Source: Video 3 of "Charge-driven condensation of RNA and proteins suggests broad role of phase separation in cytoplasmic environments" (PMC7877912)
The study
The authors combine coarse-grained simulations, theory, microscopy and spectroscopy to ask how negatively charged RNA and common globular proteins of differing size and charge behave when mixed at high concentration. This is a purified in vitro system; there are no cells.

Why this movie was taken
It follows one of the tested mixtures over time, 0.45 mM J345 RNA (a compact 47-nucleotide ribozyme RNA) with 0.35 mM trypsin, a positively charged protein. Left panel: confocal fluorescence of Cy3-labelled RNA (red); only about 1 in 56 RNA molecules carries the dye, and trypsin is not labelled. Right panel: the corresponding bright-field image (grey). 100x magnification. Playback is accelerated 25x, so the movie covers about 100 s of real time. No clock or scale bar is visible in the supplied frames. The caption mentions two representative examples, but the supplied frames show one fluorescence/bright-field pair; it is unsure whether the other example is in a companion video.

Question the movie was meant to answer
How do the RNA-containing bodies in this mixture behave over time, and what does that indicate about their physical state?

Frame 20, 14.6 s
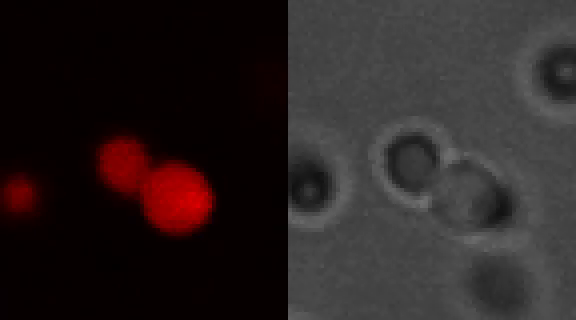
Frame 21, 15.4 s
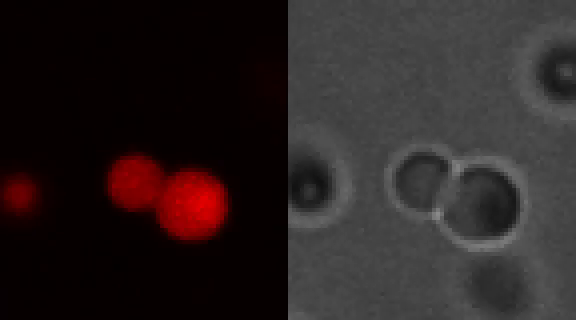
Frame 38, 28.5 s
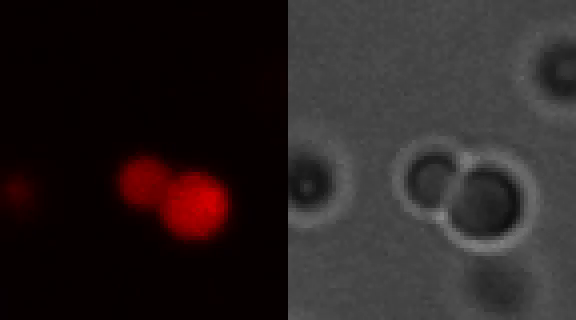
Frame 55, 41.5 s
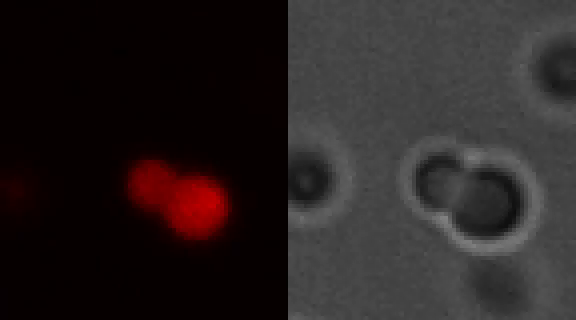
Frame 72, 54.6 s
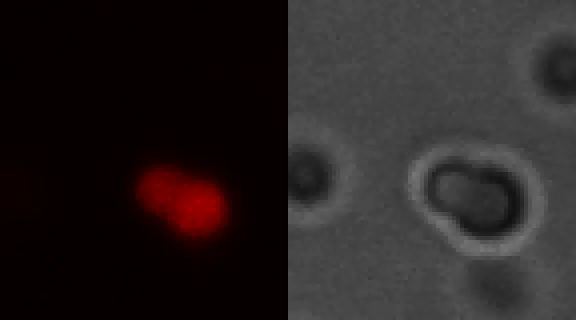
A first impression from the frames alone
A flat internal boundary persists for tens of seconds while the waist widens, then disappears. Seen: after contact at about 10.8 s, bright field keeps a nearly straight boundary between the lobes from about 15.4 s. It is still a faint seam between 41.5 and 50.8 s and has gone by about 54.6 s. Meanwhile the centres draw closer and the Cy3-RNA waist widens to almost the width of the smaller lobe. Known: in simple liquid coalescence the internal interface is lost when the film ruptures, and a neck then grows. Inference: the two condensates may first adhere and flatten against each other across a thin film or a dense RNA- or trypsin-enriched skin, like a double bubble, and join internally only later. Adhesion and fusion would then be two separate steps. A tilted overlap or a slowly filling optical notch could also look like a seam.

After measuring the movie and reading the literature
Droplet "seam" needs no film to explain it
A bright line between merging RNA-trypsin droplets is real in both fusion movies (2 of 2), but it fades gradually and a simulated continuous neck seen slightly out of focus produces the same kind of line, so it is not evidence for a separating film, although a very thin one cannot be excluded.

The decisive experiments were not done: no two-colour RNA, bleaching across the line, labelled trypsin or z-stack exists for these movies. A film of about 40 nm or less therefore cannot be excluded. What can be asked is whether the line requires one.

The line is real. In the main movie two droplets, roughly 1.6 and 2.1 µm across, meet at about 11 s. From frame 21 a nearly straight bright band separates them, and it is lost by frames 70-72. Video 2 shows a similar band. So the seam appears in 2 of 2 fusion events.

In both it fades gradually. In the main movie it falls from 27 to 10 grey levels over frames 33-69, and the outer rims approach at 0.70, 0.76 and 0.71 px/s before, during and after its loss. In Video 2 speed is also unchanged when the seam is lost (0.49 then 0.48 px/frame). It had, however, risen from 0.27 near frame 90, with the seam still visible, so constant speed is not general. Neither event shows the sudden change that rupture of a barrier would suggest.

Optics can make the line by itself. Simulated images of a continuous, film-free neck show the same bright band and cusps. Its strength falls from 0.90 to 0.08 as the neck widens, at -0.8 µm defocus, against 0.74 to 0.34 in the movie. A constant 80 nm film is too strong, and a sheet 80% denser than the droplets would turn dark, which was not seen. Films of 10-40 nm fit about as well as none, and at larger defocus the open-neck signal stops falling steadily. The model shows a film is unnecessary, not absent.

Cy3 gives partial help. In Video 2 signal in the gap is 3-5 times a no-bridge estimate at frames 42-60, before the seam peaks, suggesting an RNA bridge came first. This is one of two events and tilt could contribute. In the main movie the same test is inconclusive, and blur alone nearly reproduces the early waist. The small lobe remains dimmer (0.65 until about frame 51), but it was dimmer before contact, and the width-corrected ratio shows no jump. Focus drifts throughout.

The source paper pictures this very event in Fig. 4M and calls the merging liquid behaviour. Related papers tie fusion time to material properties, show unmixed RNA after fusion, and describe a true skin that blocks fusion.

Verdict: observation confirmed in 2 of 2 events; separate adhesion and fusion steps not supported. Slow coalescence with a defocused, perhaps tilted neck is sufficient, and nothing new about the biology remains.

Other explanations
1. Persisting film or skin, with adhesion and fusion as separate steps. About 10%.
 - For: films of 40 nm or less are not excluded. The small lobe stays dimmer in Cy3: ratio 0.65 until about f51, then 0.73 at f72. It was about 0.76 before contact, so it did not rise on contact.
 - Against: no abrupt seam loss or speed change at loss in 2 of 2 events. A constant 80 nm film would stay at 0.7 or more, and an 80 nm sheet 80% denser than the droplets would turn the seam dark (0.60 to -0.44 at -0.8 µm), which was not seen. The width-corrected Cy3 ratio shows no jump (0.81-0.88, f21-76).

2. Tilted overlap or rotation as the main cause. About 13%; likely a contributor, especially in Video 2 where one lobe leaves focus. A tilted open neck also gives an internal arc. Without z-stacks it cannot be separated.

3. Encoding, splice or saturation artefact in the main movie. About 2%. Frame differences are smooth after f21 and red reaches at most 242. Video 2 red does reach 255 somewhere in the field, but the doublet peaks are about 219 or less.

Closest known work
- PMC7877912 (opened, nearest): same event, pictured in Fig. 4M and read as liquid merging over about 1 min. It does not discuss the seam in the passages read. What is left as new here is only an optical account of that line and its measured fading; no new biology.
- PMC8514506 (opened): fusion times of four condensates are proportional to radius and governed by viscosity, interfacial tension and shear relaxation, 30 ms to 1.8 s at 3 µm radius. Same: slow fusion as a material property. Differs: other systems, faster.
- PMC10275638 (opened): fused RNA-peptide coacervates hold separate unmixed RNA regions before equilibrating. Same: merged outline with incomplete mixing. Differs: two RNA labels, hours.
- PMC11338219 (opened): interfacial crosslinks arrest fusion of PDDA-ATP coacervates. Same: the proposed skin. Differs: distilled water, months, no fusion.
- PMC11788481 (not opened, abstract only): simulated kinetic arrest of condensate coalescence.

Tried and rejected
- Cy3 waist at f21 as proof of an open neck: blurred tangent discs look nearly the same.
- Mirrored-tail bridge test in the main movie: unstable and inconclusive. In Video 2 it is only informative before about f66; at f96-102 measured falls below predicted (105 v 121, 101 v 163) because the lobes overlap.
- Cy3 lobe ratio as an exchange test: confounded by size and focus.
- My first claim that the 80 nm film 'stays strong' while only the open neck fades was too sharp: at -0.8 µm the film also falls, 1.35 to 0.78, and thinner films fall further.
- Area-threshold bright-field outline captured one lobe before f56.
- Video 2 seam finder jumped to the halo after f126.
- Peak-picked call-20 values at larger defocus can come from the small lobe's centre; a check repeats them at a fixed plane.

